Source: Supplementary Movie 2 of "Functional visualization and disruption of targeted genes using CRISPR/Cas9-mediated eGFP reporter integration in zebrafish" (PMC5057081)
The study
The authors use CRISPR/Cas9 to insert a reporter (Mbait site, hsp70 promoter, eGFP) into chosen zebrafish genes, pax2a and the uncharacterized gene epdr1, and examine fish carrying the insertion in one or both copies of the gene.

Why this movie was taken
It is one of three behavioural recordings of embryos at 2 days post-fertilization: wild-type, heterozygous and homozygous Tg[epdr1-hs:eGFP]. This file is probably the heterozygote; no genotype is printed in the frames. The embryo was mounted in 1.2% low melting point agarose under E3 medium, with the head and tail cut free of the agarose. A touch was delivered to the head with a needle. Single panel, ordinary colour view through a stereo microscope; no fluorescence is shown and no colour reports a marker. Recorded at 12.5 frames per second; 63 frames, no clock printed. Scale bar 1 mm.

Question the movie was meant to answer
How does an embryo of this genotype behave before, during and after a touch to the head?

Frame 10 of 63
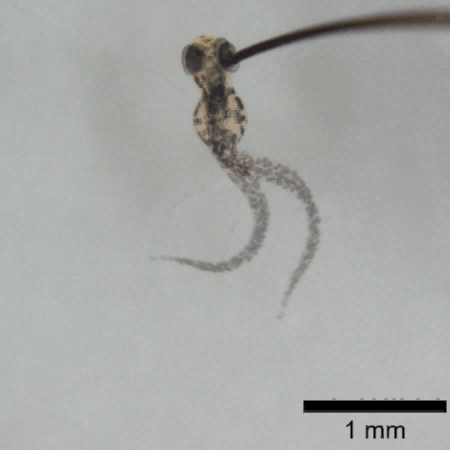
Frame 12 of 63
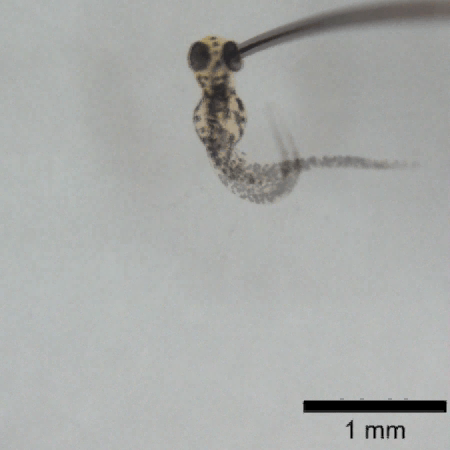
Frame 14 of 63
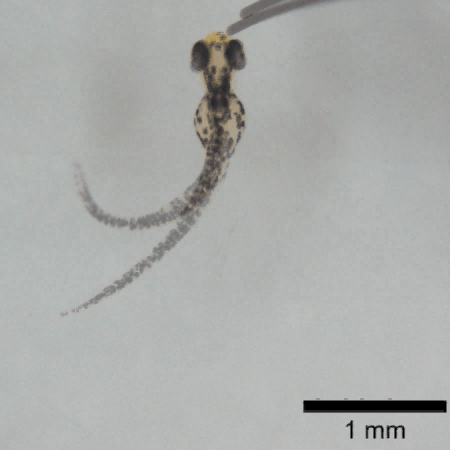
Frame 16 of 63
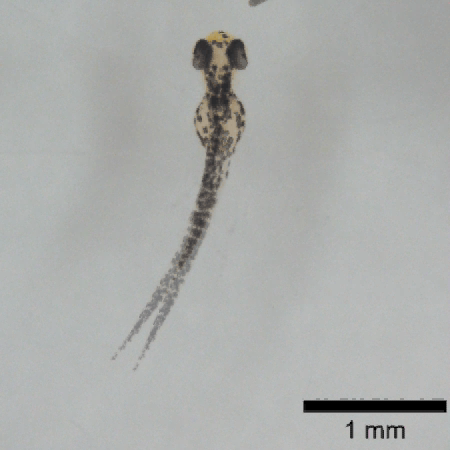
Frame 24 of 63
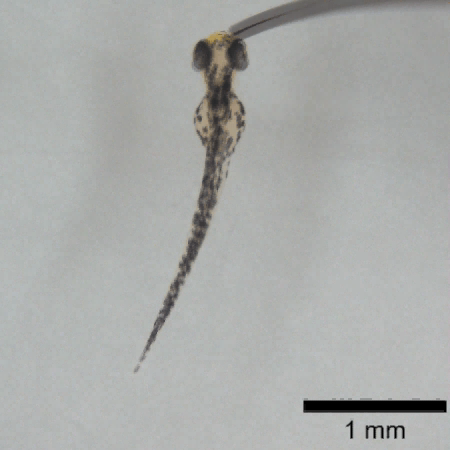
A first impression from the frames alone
Deep, recurring coils under sustained contact may be struggling rather than escape swimming. Seen in frames: the order right angle, deep right hook or U, broad left curve appears at the same frame spacing in burst one (11-13) and burst two (38-40). Many large bends show sharp melanophores, although the exposure does allow smearing (12-13, 31, 34). Established knowledge: fish and tadpoles have a struggling pattern, evoked by restraint or sustained skin contact, with slower and larger bends than swimming and, in several descriptions, waves moving from tail to head. Inference: if the bends here last about as long as the frame interval, the sampled order is real and the beats are far slower than the 20-40 Hz assumed in the notes. The long second response would then be struggling. The apparent base-to-tip order argues against a tail-to-head wave, so wave direction is the key test. Aliasing of fast beats could give the same pictures.

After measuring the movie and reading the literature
Movie too slow to tell struggling from swimming
Touched fish embryos throw their tails into deep, twisted coils, but every movie frame mixes two moments 80 ms apart, and once these are separated the order of tail shapes is in most bursts no smoother than a shuffled order, so the movie cannot tell slow struggling from ordinary fast escape movements.

The question was whether deep, recurring tail coils in a needle-touched 2-dpf zebrafish embryo are slow struggling rather than escape swimming. The deciding tests, bend duration and wave direction, cannot be run on this movie.

The coils are real. Each frame is an equal mix of two successive samples (22 of 22 mobile postures appear in exactly two consecutive frames). Unmixing gives one tail per sample. The tail is more than 45 degrees off axis in 18 of 64 samples, and closes into a loop at r39. In some samples it appears rolled, showing two pigment stripes with an out-of-focus tip.

The recurring order is there, at r11-13 and r38-40, but chance explains it: the two bursts share two left-right triples, expected in 63% of shuffles.

Is the sampled order a slow movement? If bends lasted well beyond 80 ms, neighbouring samples should resemble each other. In 4 of 7 bursts, including the long one here, they do not; pooled over three fish the step size equals the shuffled value (ratio 1.00, P=0.53). The measure does pick up the slow tail return after bursts. Against this, 3 of 7 bursts, two of them in this movie, lean smooth (0.68-0.79, P 0.10-0.13). Simulations exclude half-cycles of 180 ms or more throughout, and near-regular 4-7 Hz beats. They do not exclude fast beats, about 3 or 8-10 Hz, or an irregular rhythm with the 71 ms half-cycle of struggling tadpoles.

Sharp pigment does not help. Moving samples are mildly blurred (17 of 29 below the resting range, typical smear 3-4 px), and blur limits speed times exposure, which the paper does not give.

The needle's presence alone does not sustain movement: burst 2 ends about 4 samples before the needle leaves, and the homozygote rests twice with the needle near its head. The longest burst here did accompany the longest hold, in one fish.

Wild-type and homozygote coil too (2 of 2 other movies), so nothing points to genotype, though with one fish each this is untested. The paper reports only a normal touch response; its epdr1 figures and supplement show no behaviour. Struggling to head grip is known in tadpoles and named in zebrafish; larval swimming runs at 20-40 Hz.

Conclusion: undersampled escape movement is the best guess (about 55%), with slow coiling (25%) and struggling (20%) open. Filming at 500 frames/s with brief and held touches would settle it.

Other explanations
1. STRUGGLING (slow, deep, tail-to-head), about 20%. FOR: deep bends; in this movie the longest burst came with the longest hold (1 fish). An irregular 71-ms half-cycle fits. AGAINST: near-regular 4-7 Hz fits poorly; movement ends while the needle is still there. S-shapes at r9, r10, r25 do not give wave direction.
2. SLOW COILING mixed with swimming, about 25%. FOR: loops at r39 and r58; 3 of 7 bursts lean smooth; gripped tadpoles first coil with 183 ms half-cycles. AGAINST: half-cycles of 180 ms or more throughout all bursts give 0.73-0.98, below the observed 1.00, so coiling could only be part of it.
3. 'SHARP, THEREFORE SLOW': rejected as an argument. Moving samples are in fact mildly blurred (17 of 29), and blur limits speed times exposure; no exposure is given. Inference: 21 um at 200 mm/s needs about 0.1 ms, at 5 Hz about 0.6 ms.
4. HETEROZYGOTE-SPECIFIC change: no support; coils in wild-type and homozygote too, but one fish per genotype, so not tested.
5. FRAME BLENDING: shown for the doubled tails (22 of 22); does not create the coils, which survive unmixing.

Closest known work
PMC12723385 (opened), nearest: Xenopus tadpoles gripped by the head coil, then struggle, at 240 fps; struggling half-cycles 71 ms, tail-to-head waves. Same: head stimulus or restraint, deep bends. Different: species, firm grip, timing and direction resolved. It cites zebrafish struggling (Liao and Fetcho 2008, not opened).
PMC7029186 (opened): zebrafish larvae, tail beats mainly 20-40 Hz, head-embedded at 4 dpf; its introduction gives coiling at 1 dpf and burst swimming at 2-3 dpf. Different: older fish, spontaneous or light-evoked swimming.
PMC6146226 (opened): review naming escape, swimming and struggling as distinct zebrafish behaviours; no 2-dpf kinematics in the passages read.
LEFT AS NEW: nothing shown; only a possible 2-dpf instance, untested.

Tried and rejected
Recursive unmixing diverged; replaced by box-constrained least squares. Scale-bar detection first gave 53 px from wrongly chosen rows; corrected to 142 px. Wave direction from S-shapes: undecidable at 80 ms. Sharpness as speed: rejected without the exposure. Recurring motif as rhythm: rejected (P=0.63). My first claim that 4-7 Hz is a poor fit held only for near-regular beats; with irregular beats (CV 0.6) it no longer holds, so struggling and coiling were raised and escape swimming lowered from 65% to 55%. Limits: burst edges set by eye (shifting them changes the pooled ratio to 0.99-1.06); bursts of 5-17 samples have little power singly; the centroid angle is coarse for closed loops; wild-type small-amplitude swimming was not in the pooled set.

